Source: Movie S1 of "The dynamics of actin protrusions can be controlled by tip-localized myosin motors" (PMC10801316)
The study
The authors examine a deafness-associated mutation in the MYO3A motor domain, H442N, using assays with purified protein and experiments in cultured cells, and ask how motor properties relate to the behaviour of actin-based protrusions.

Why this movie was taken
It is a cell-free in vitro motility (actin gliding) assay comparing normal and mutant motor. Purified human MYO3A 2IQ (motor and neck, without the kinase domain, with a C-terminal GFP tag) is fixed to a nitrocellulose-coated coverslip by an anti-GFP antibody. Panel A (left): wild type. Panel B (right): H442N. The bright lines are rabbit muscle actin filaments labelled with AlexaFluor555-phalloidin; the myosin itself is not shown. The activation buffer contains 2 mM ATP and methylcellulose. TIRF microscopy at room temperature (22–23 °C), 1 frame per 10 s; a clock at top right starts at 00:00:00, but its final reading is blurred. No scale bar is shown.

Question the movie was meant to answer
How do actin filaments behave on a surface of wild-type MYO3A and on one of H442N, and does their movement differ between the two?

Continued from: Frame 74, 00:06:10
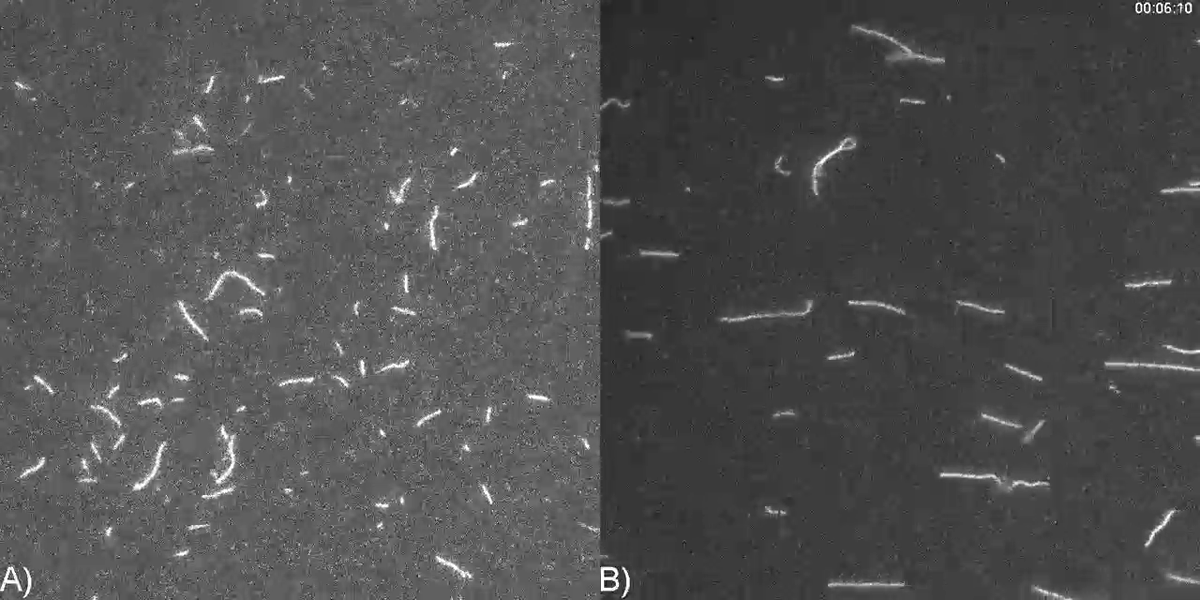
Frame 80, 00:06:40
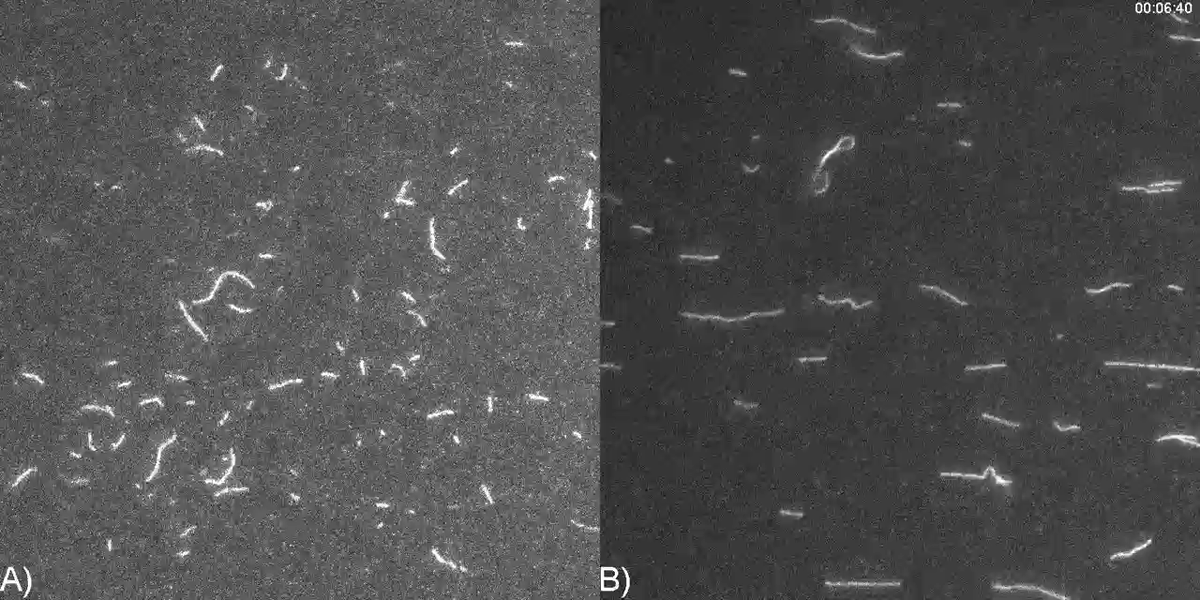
H442N heads keep driving free filaments at the usual pace, about three times as far as the wild-type arc, whose front creeps toward a pinned neighbour while its tail follows. Wild-type motors therefore stay active but slow.

Snags on H442N now show two mechanical outcomes. One long filament's front has stopped while its rear keeps advancing, so the body between them steepens into a sharp buckle: heads behind the anchor push it into compression. Another long filament stays straight with both ends nearly still, probably held at its rear or at several points, where pulling keeps actin taut or holds it outright. The filament with the turned-up rear has resumed full pace and straightened, so its stall was brief.

The looped H442N filament keeps its upper loop while its straight tail is drawn up along the body. A new end then curls out at the bottom, probably the leading tip, which has rounded the upper loop and doubled back along its own body. The Y-shaped pair separates as both filaments glide the same way at similar speed, confirming overlap rather than a branch.

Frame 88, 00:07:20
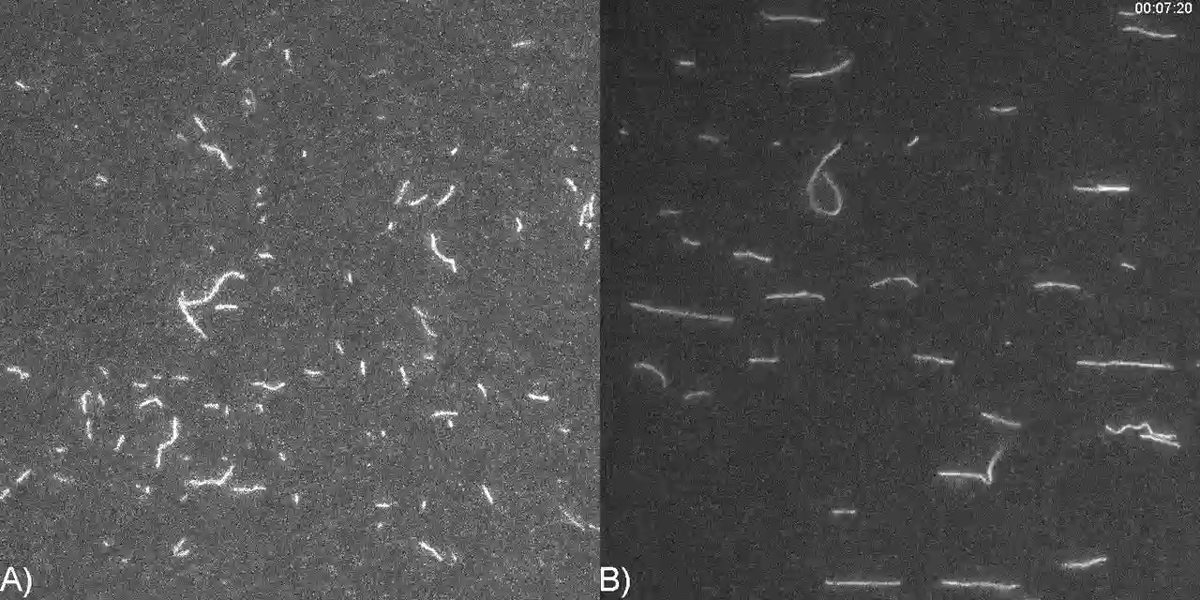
H442N heads still move free filaments at an unchanged pace in both directions. Wild-type filaments creep about a quarter to a third as far: one bent filament draws its upright tail around its corner, and the arc's front reaches its pinned neighbour while its tail keeps retracting, so contact does not stop it.

Pinning on H442N proves reversible. A long filament near the edge barely moves until about 07:00, then glides at full pace straight away, as if one stuck head had let go. Another long straight filament remains held. The sharp buckle has opened: the front stays anchored while the rear arm swings out at an angle, probably as elastic bending springs free where heads lost their grip.

The looped filament's upper loop has been pulled straight as its lower loop grew, so the upper end is the trailing tail. A loop that widens favours a hindered front over a freely steering tip. Elsewhere, a short filament has run into an oncoming pair, and the outcome is not yet visible.

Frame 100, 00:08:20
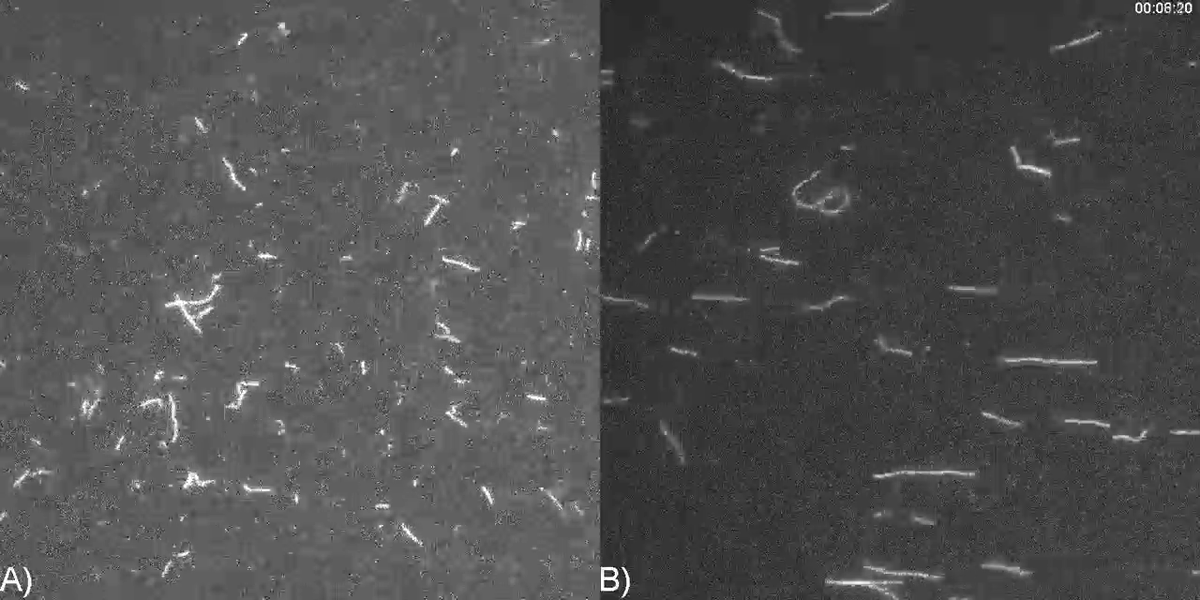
H442N heads keep driving free filaments at a steady pace, about three times as far as wild-type movers, and anchors keep forming and releasing. The buckled filament's front is still at first, then resumes full pace within about 10 s, drawing its swung-out arm round the corner until it lies straight; its anchor has let go. Another repeats the sequence: its front holds, its rear pushes up a buckle, then the rear arm swings aside. A shorter filament stalls midway with its front turned up.

The head-on collision resolves into three filaments, one passing the other two, so contact did not block them. One long filament slides past the held straight one, which stays put. The looped filament's tail is drawn down beside the tip curled inside the coil, then on round the coil. By 08:20 the end pointing up and outward is therefore probably the leading tip, starting to leave the way the tail came in.

On wild type, the arc's front crosses its pinned neighbour and the bent filament pulls straight. Another shortens into a crumple at one end, so these slower motors can probably also buckle actin against an anchor.

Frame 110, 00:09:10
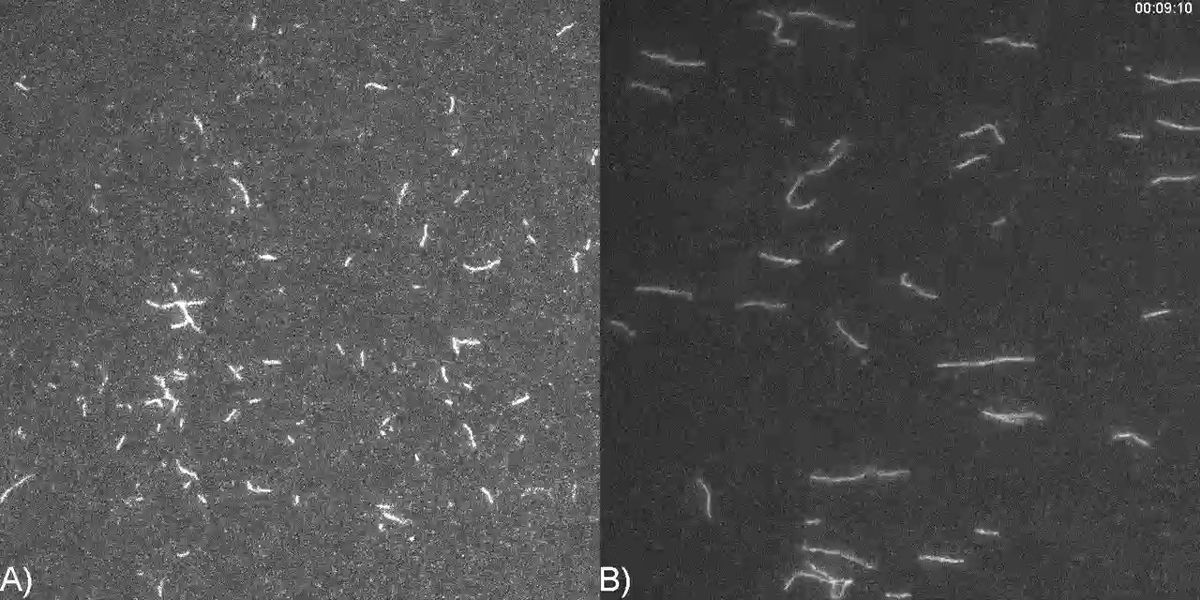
H442N heads keep driving free filaments about three times as far as the clearer wild-type movers, and long filaments held earlier in the movie now run freely. The short H442N filament that had stalled has recovered: its front snakes through tight opposite turns, then its body follows and straightens, so its snag was brief. Another glides onto a pinned neighbour, which stays put.

A V-shaped H442N structure opens into two filaments gliding the same way. Two overlapping filaments had been travelling together there since about 06:20, so this is parting, not breakage. The filament whose rear arm swung aside still has its front held. The looped filament's coil unwinds as its upper, leading end extends and its lower end, the tail, is drawn round the bend; the leading end now crumples, as if meeting new resistance.

On wild type, the arc's front creeps farther past its pinned neighbour, and another filament advances slowly with its front curving, so those motors remain active.

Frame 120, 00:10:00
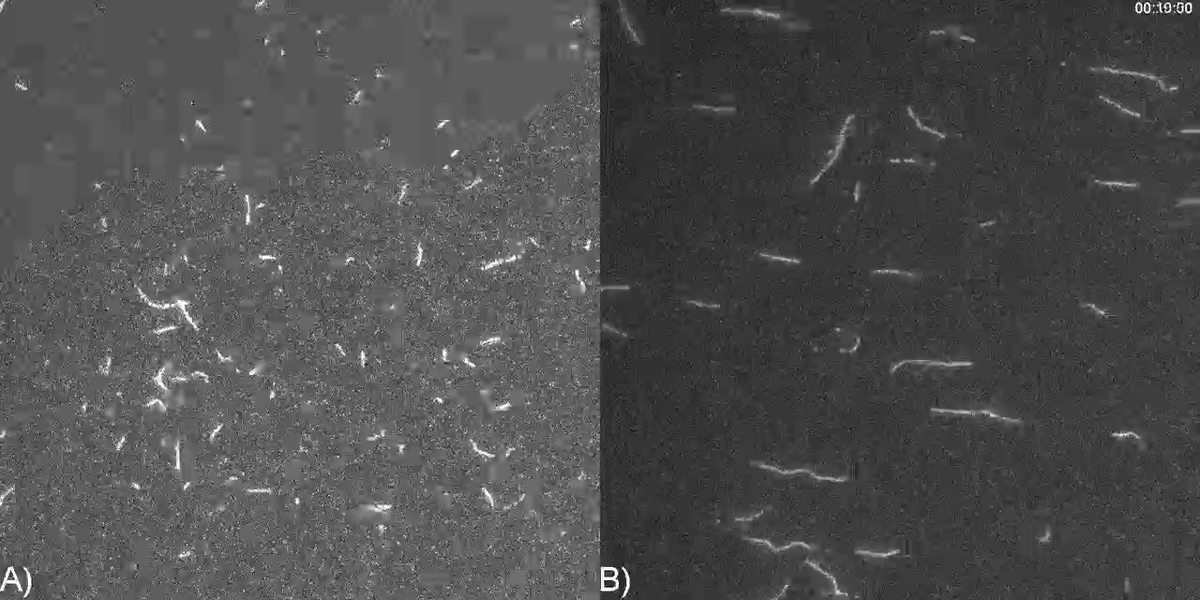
H442N heads still drive free filaments about three times as far as the clearer wild-type movers, so nearly ten minutes of cycling brings no visible rundown. Two short H442N filaments crumple into compact knots by about 09:30, then unfold. One emerges straight and roughly as long as before, so it probably buckled at a brief snag, or its tip made a tight turn, without breaking. The other is an arc that looks fragmented, but only in the final, degraded image. A third turns its front nearly ninety degrees and its rear follows. Within an overlapped group, one filament slides steadily out while its partner stays held.

The looped H442N filament's lower end is drawn up straight while its upper end hardly advances and stays crumpled until about 09:40, consistent with motors feeding it into resistance. In the last 20 s the upper end throws out a loop and then extends beyond the crumple, so it has probably come free. Its shorter final length may be lost faint detail.

On wild type, the arc creeps forward and straightens, and a filament in the large cluster slides its front out, curving, as its rear withdraws.

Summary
MYO3A heads held on the coverslip by their GFP tags cycle through ATP and push phalloidin-stabilised actin, so each filament glides in the direction set by its polarity. Both motors were active by 00:30. H442N moved its free filaments about three times as far per 10 s as wild type, with no rundown to 10:00. About three-quarters of H442N movement ran one way along the shared axis and a quarter the other way, at equal speed, and oncoming filaments slid past each other (04:50), which rules out drift.

Local anchors interrupted this movement. On H442N, heads pushing behind a held front buckled actin into a knot (01:50); its front came free at about 02:00 and the filament snapped at 02:20–02:30, leaving a stub that later glided off. A buckle at 06:40 opened without breaking, and its front resumed full pace by about 07:40. Other long filaments were held, then released. One long filament (from 04:10) repeatedly circled as its leading tip steered round, its tail following the same track. Wild-type filaments crept, steered around bends and sometimes crumpled. Their large arc broke into several pieces by 03:30–04:10. The long kinked filament broke by about 02:50, and its front part crept on as a curved filament to the end.

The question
Filaments glide on both surfaces, but H442N moves them faster: the median step of moving filaments was 2.9 to 3.2 times the wild-type step in every part of the movie. Filament images are similarly wide in both panels, so a difference in magnification is unlikely to explain this. In any 10 s step about half of the tracked wild-type filaments, but only about a quarter of H442N ones, were nearly still. The movie clearly answers whether movement differs. It answers less well by how much in real units, and not why: there is no scale bar, the clock is partly blurred, and each motor has one field. Faster detachment of H442N heads, through quicker ADP release or ATP binding, would explain the result. So would more inactive heads, different motor density or greater drag on the wild-type surface. Faster gliding does not show that H442N works better in cells, where load and regulation matter: another deafness mutation, G488E, speeds gliding yet lowers ATPase and fails to reach filopodial tips [PMC7947357].

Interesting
1. Wild-type actin becomes a population of short pieces: traced pieces roughly double, from about 40 to 90, their median length halves, and filaments of the longest class nearly vanish by 06:40, while the total length in view falls by only about 30%. H442N keeps a stable number and many long filaments. Breakage therefore contributes, though some filaments also leave or dim. Myosin force is known to fragment gliding actin, more so at higher motor density or lower ATP [PMC4995457, PMC7948409], so long-bound or inactive wild-type heads may strain filaments until they break. The contrast is clear; the cause is uncertain. Track length distributions across motor densities, ATP levels and illumination, and after removing inactive heads.

2. On H442N, short and long free filaments glide at similar speed, suggesting that even short ones engage enough heads for kinetics to set the pace. I am moderately confident. Measure speed against length while diluting the motor, alongside ADP-release kinetics.

3. H442N filaments keep largely to one shared axis for ten minutes, and most run the same way along it, whereas wild-type filaments point every way. Closely spaced heads may catch each advancing tip before it wanders, or initial flow alignment may simply persist; flow could also have biased polarity by bending leading tips downstream. The alignment and bias are clear, the explanation speculative. Vary flow direction and motor density, then measure path persistence and direction for both motors.

